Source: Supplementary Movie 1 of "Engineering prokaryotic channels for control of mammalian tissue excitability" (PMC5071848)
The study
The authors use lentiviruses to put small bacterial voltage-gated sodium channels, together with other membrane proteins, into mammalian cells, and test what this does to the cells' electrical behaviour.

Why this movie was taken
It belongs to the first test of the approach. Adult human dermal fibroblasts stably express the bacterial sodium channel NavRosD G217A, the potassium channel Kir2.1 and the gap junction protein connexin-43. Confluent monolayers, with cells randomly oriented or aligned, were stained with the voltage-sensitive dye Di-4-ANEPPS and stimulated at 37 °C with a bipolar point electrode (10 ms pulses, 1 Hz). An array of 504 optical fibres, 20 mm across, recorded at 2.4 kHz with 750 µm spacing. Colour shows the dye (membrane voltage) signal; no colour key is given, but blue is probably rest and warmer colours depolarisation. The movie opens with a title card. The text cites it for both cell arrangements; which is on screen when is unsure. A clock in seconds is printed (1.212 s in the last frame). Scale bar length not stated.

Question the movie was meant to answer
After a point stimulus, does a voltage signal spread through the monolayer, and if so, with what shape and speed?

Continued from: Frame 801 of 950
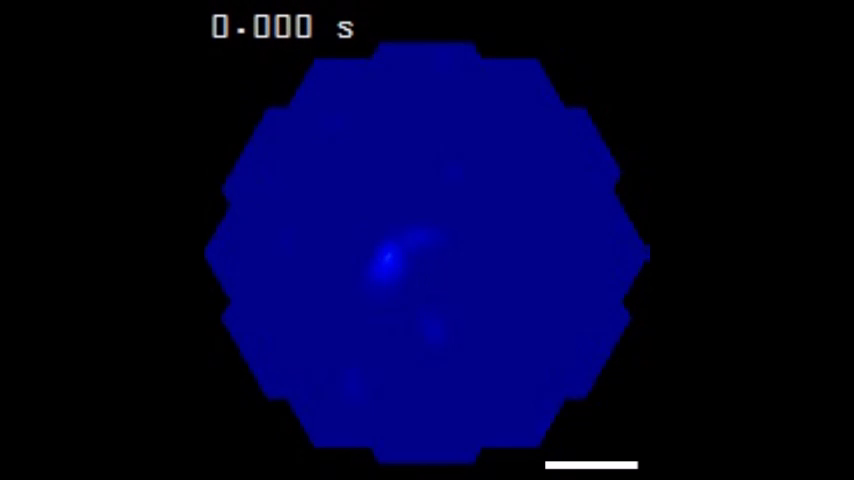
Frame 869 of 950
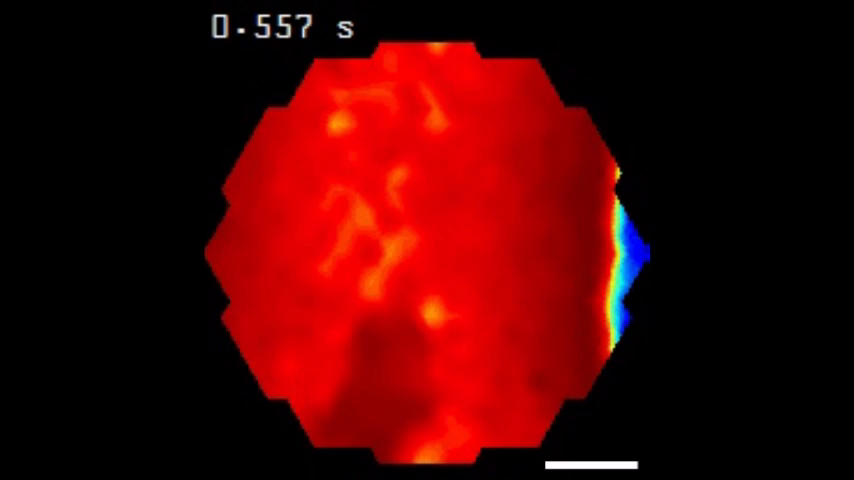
The aligned fibroblasts show the same wave at the same clock times, so this is the replayed beat and not a second response. By 0.098 s the two lengthwise tips lie more than 5 mm from the source, and conduction along the presumed cell axis holds at about 5 cm/s. The flanks, now nearly straight, advance at about 1.5 cm/s toward the farther edge and 1.8 cm/s toward the nearer, although the first 0.1 s covers more crosswise distance than that allows. The electrode probably captured a patch a millimetre or so in radius directly, or fired slightly before clock zero. A speed ratio of about 3 would imply roughly ninefold higher resistance across the cells in simple cable theory.

The wedge rises late and unevenly, lagging at 0.197 s while tissue around it has fired, then outlasts its neighbours from 0.459 s. The wave passes it without breaking, so conduction is not blocked there, whether its cells respond slowly or their signal is distorted.

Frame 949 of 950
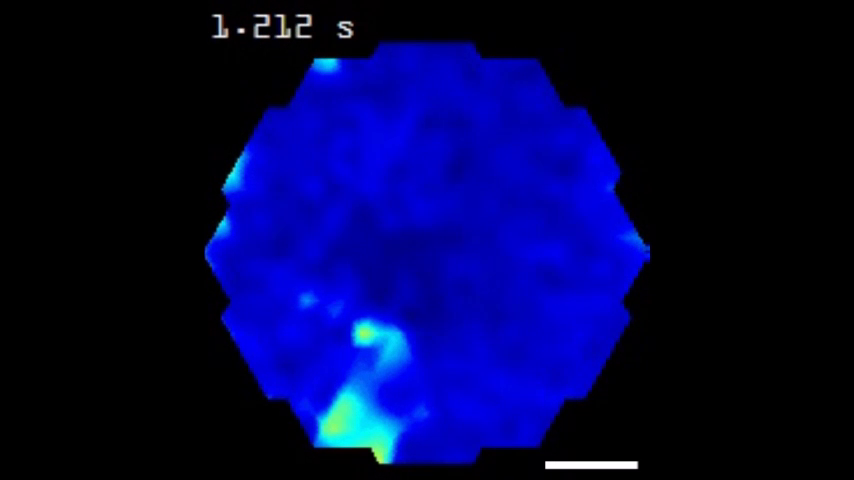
The aligned fibroblasts repolarise from the source strip outward across the presumed cell axis, again at the same clock times, so this is still the replayed beat. The source strip sags patchily at 0.655 s and is mostly at rest by 0.786 s; the nearer flank follows by about 1 s, and the last-fired edge by 1.212 s. The boundary first moves at 2.5 to 3 cm/s, slows to about 1.6 to 1.8 cm/s, then the last millimetre or two fall almost together. Those cells were already partly repolarised, and resting neighbours probably drew them down through connexin-43 while Kir2.1 current grew. The boundary is more ragged than the upstroke front, in keeping with recovery's greater sensitivity to local channel balance.

The wedge runs from the edge toward the source and stays raised, without re-exciting resting cells beside it. In the paper's aligned sheet carrying NavSheP instead (Supplementary Movie 2), a strip running from the central stimulus toward the same edge also recovers late. A defect at one place in two cultures favours electrode shadowing over real prolonged depolarisation.

Both sheets thus regenerate a wave shaped by cell arrangement, but repeated 1 Hz capture is not shown.

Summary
Human dermal fibroblasts, not normally excitable, here conduct action potentials with three added proteins. Kir2.1 should hold a negative resting voltage, NavRosD G217A should drive the upstroke, and connexin-43 should pass current to resting neighbours; the movie shows the combined result, not each protein's share.

In the randomly oriented sheet, depolarisation began just inside one edge, started slowly, then crossed nearly the whole 20 mm field by 0.73 s at about 3 cm/s. Cells stayed depolarised for roughly 0.8 s, then recovered in the order they fired, at about 4 cm/s: entry edge by about 1.0 s, far edge by about 1.5 s.

In the aligned sheet, the wave started near the centre and grew as an ellipse, reaching both lengthwise edges by 0.197 s. Its crosswise front was still finishing at 0.573 s. Recovery began along the source strip, mostly complete by 0.786 s, and reached the last-fired edge by about 1.2 s. Each section plays one beat twice.

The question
Yes, a voltage signal spreads through both monolayers. The movie answers shape clearly and speed partly. The randomly oriented sheet carries a smooth, broadening arc, inward at under 2 cm/s for the first 0.1 s and then about 3 cm/s (frames 197 to 293, again by 483). The aligned sheet carries an elongated front, about 5 cm/s lengthwise and 1.5 to 1.8 cm/s crosswise (frames 649 to 719, again by 869). Sustained speed and brief upstrokes over many millimetres indicate regeneration, not passive spread. Amplitude cannot be compared, since every site reaches the top of the scale and is probably scaled to its own peak. Speeds are my estimates, scaled from the 20 mm field. The cell axis is inferred from the front, and only part of the isotropic front is visible. Controls lacking each protein and sustained 1 Hz capture are not shown.

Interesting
First, recovery is patchier than the upstroke, with slow sagging before an accelerating fall (frames 293, 571, 719). Repolarisation may depend on a fine balance of NavRosD and Kir2.1 currents that differs between cell groups. Moderately confident; compare maps with channel expression in the same sheets, and partly block Kir2.1 with low barium.

Second, late-firing cells have shorter action potentials. At half height they last about 0.72 s near the isotropic entry edge and 0.64 s at the far edge; in the aligned sheet, about 0.62 s at the source and 0.45 to 0.5 s at the flank edges. Coupling to recovered neighbours is a likely cause, as in rat heart (PMC3792354). Moderately confident; move the electrode to see whether the gradient moves, and partly uncouple the cells. Alignment itself need not shorten the action potential: with NavSheP (Supplementary Movie 2) the aligned sheet's lasts longer than the random one's.

Third, a wedge beyond the aligned source rises late and stays raised at 1.212 s (frames 719, 949) without re-exciting neighbours. A strip in the same place recovers late in the NavSheP aligned sheet, so electrode shadowing is likeliest, though poorly coupled or damaged cells are possible. Move the electrode and re-record: a shadow would move with it, damaged cells would not. Then stain for connexin-43 and viability there.

